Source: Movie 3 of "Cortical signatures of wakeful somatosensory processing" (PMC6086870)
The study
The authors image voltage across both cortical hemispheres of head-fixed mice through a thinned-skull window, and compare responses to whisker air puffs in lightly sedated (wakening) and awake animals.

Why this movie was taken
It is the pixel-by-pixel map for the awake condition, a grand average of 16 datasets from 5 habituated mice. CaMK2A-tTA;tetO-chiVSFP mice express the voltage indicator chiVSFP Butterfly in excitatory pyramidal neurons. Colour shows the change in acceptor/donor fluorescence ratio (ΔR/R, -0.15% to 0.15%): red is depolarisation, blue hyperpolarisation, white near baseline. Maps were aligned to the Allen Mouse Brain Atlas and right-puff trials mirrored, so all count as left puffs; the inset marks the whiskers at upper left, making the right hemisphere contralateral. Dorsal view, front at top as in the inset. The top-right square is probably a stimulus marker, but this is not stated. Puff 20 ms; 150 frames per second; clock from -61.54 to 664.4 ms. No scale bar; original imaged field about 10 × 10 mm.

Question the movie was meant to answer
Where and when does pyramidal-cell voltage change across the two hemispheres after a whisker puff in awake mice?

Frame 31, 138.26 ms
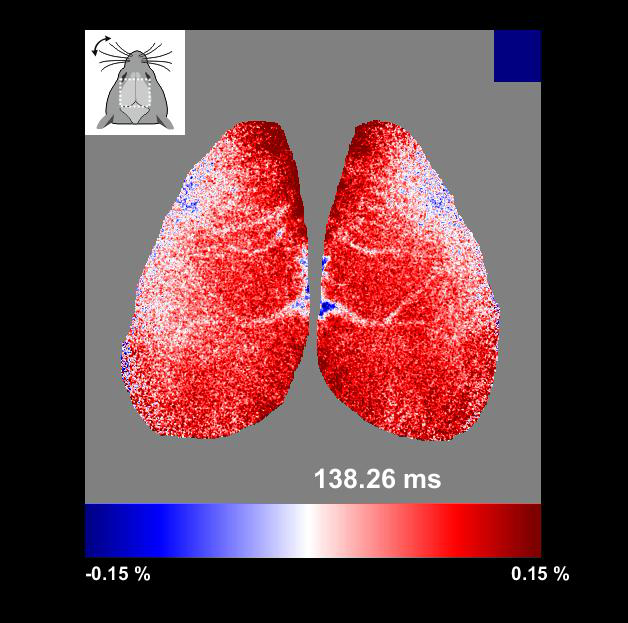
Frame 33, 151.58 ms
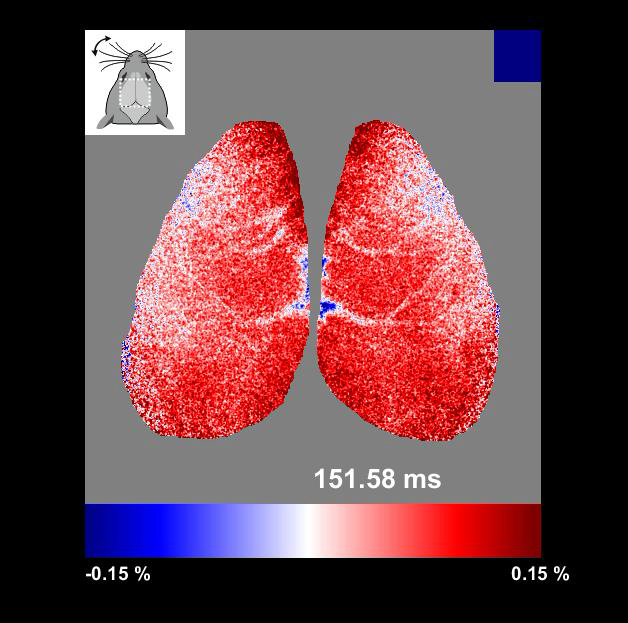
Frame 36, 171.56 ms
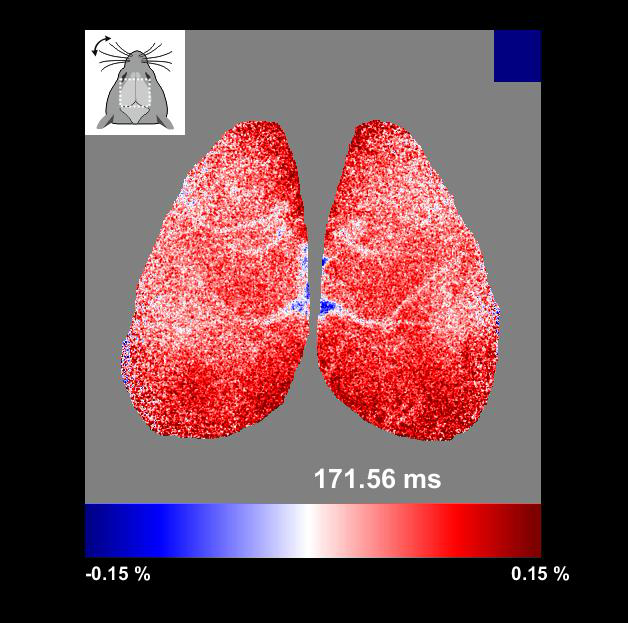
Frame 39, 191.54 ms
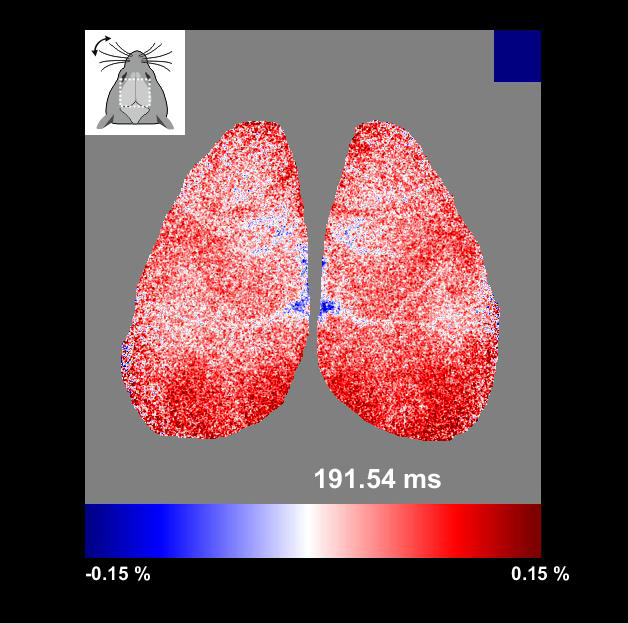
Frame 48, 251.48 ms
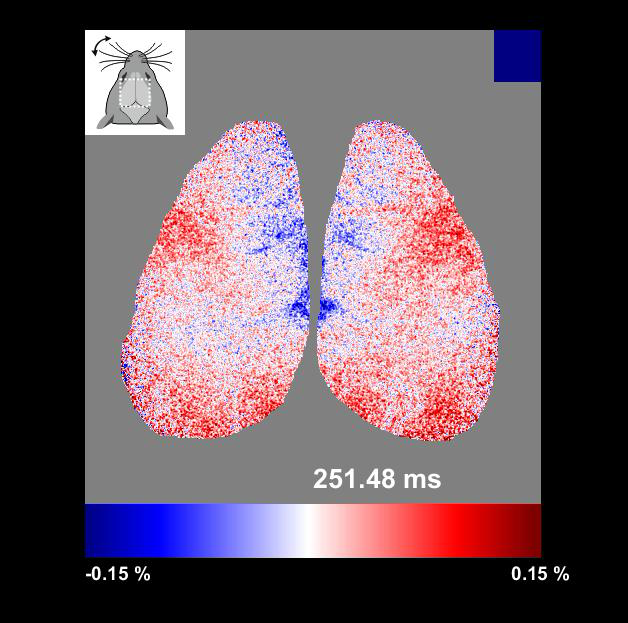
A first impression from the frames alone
The former whisker-response core becomes a local trough inside the shared depolarisation. Frames: from about 165 ms, and clearest at 185-225 ms, a pale patch of weak depolarisation lies at nearly the same lateral position as the saturated core at 31-58 ms. Cortex in front of and behind it stays more strongly depolarised. My notes recorded only that the barrel field stayed weakly positive, which missed this local minimum. Established: whisker input recruits feedforward and recurrent inhibition, and recently used thalamocortical and cortical synapses can be depressed. Inference: the columns that responded most may be partly refractory, or still inhibited, when the later shared drive arrives. The shared rise would hide a barrel-specific after-suppression that never goes below baseline. Caution: the mirrored left cortex is also rather pale, more diffusely, so part of the trough may be bilateral.

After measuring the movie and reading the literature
A late dip where whisker input arrived
About a fifth of a second after a whisker puff in awake mice, the touch area that responded first is less active than the cortex in front of and behind it; a shallower dip at the matching place on the other side accounts for about half of this, and the cause of the rest is untested.

The deciding tests cannot be run here: maps for each mouse, left and right puffs apart, and a record of movement. What follows rests on one awake grand average.

In that average the pattern is real. The late minimum in right lateral cortex at 185-225 ms lies within four pixels of the early response peak. A front-to-back dip is present in 16 of 16 frames from 158 to 258 ms, and is 0.05-0.06% ΔR/R deep at 205-245 ms. Baseline and end frames show nothing comparable.

The proposed cause, that columns are quiet because they had responded most, does not explain most of it. The left barrel field responded early with only about 0.03% against 0.14%, yet it also dips in 16 of 16 frames, and about 55% of the right-hand contrast is matched on the left. Nose and mouth cortex in front and visual cortex behind carry the late response on both sides; the barrel fields between them carry little. The ipsilateral barrel site also dips in the wakening movie. This is what is expected if the dip mainly reflects where the late drive goes.

Some results go against that reading. The right dip is deeper in 16 of 16 frames, its contrast is about 1.8 times the left, and of 359 positions tested the strongest right-left contrast lies beside the early core. Local after-suppression could produce this. But once a pre-puff offset is removed the core is level with its mirror, and the excess is carried by a higher right surround. Extra drive that bypasses the core and extra drive cancelled in the core look the same in these data.

Movie 4, the same data by area, gives equal barrel values on both sides at 205 ms, so it is no independent repeat. In both wakening movies, one condition, the contralateral dip is absent despite a similarly strong early response; rebound from hyperpolarisation may mask it. A lateral patch near the window edge outlasts the dip to about 500 ms and may be a residual signal.

The paper plots the two barrel traces converging (Fig S4B), but its maps stop at 131.6 ms and the passages read do not mention the dip. In anaesthetised rat, a brief whisker stimulus suppresses later up events for seconds, most at the stimulated barrel (review). What is left as new is a brief, awake, largely two-sided pattern with a small one-sided excess whose cause is untested.

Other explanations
1. After-suppression, refractoriness or synaptic depression of the stimulated columns, adding to the bilateral dip: about 25%. For: location; 1.8-fold contrast; the core fails to share the right hemisphere's extra ~0.75; precedent in anaesthetised rat. Against: the core is not below its mirror; early-late asymmetry correlates at only r = -0.11 at 185-225 ms, and positively just before (+0.35 at 152-171 ms, +0.12 at 165-185 ms); the contra trough is absent in wakening despite a similarly strong early core, though rebound after hyperpolarisation confounds that.
2. Residual haemodynamic or window-edge signal: about 8% for the trough, more likely for the lateral patch. For: that patch lasts to ~500 ms; lateral cortex is only partly in the window; vessel-shaped lines are visible. Against: starts at ~158 ms, broad and area-like, absent from the contra side in wakening.
3. Noise or colour-inversion artefact: about 2%; baseline and end windows never reach this contrast.

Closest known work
PMC5469390 (opened): nearest. A review describing Deneux and Grinvald (original not found in a check, not opened): after a brief whisker stimulus in anaesthetised rat, up events fail for seconds, maximally at the stimulated barrel. Same: later shared activity is weaker where input arrived. Differs: anaesthetised, seconds long, stimulated barrel only. Left as new: an awake, 160-250 ms, two-hemisphere map in which much of the dip is bilateral.
PMC6086870 (opened): source; plots contra/ipsi convergence, not the spatial trough.
PMC8632658 (excerpts): air-puff voltage imaging in awake barrel cortex, one small field, so no spatial trough can be seen.
PMC10570354 (excerpts): awake widefield voltage responses to whisker input; no late local trough in the excerpts.
PMC10860602 (excerpts): whisking depolarises barrel cortex; bears on movement drive, no map.

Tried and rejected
Noise: rejected by baseline and end windows. Mirror misalignment: the left trough was searched freely with four disc sizes and stayed shallower. Sensor row or vessel: narrow medial row, broad trough. Pixel correlation of early with late amplitude: r = 0.01 at 185-225 ms, so no hemisphere-wide rule. Atlas sampling of SSs on the left in Movie 4 and on both sides in Movie 2 fell on background or edge and was discarded. Per-mouse and per-side tests cannot be run: only pooled averages exist.

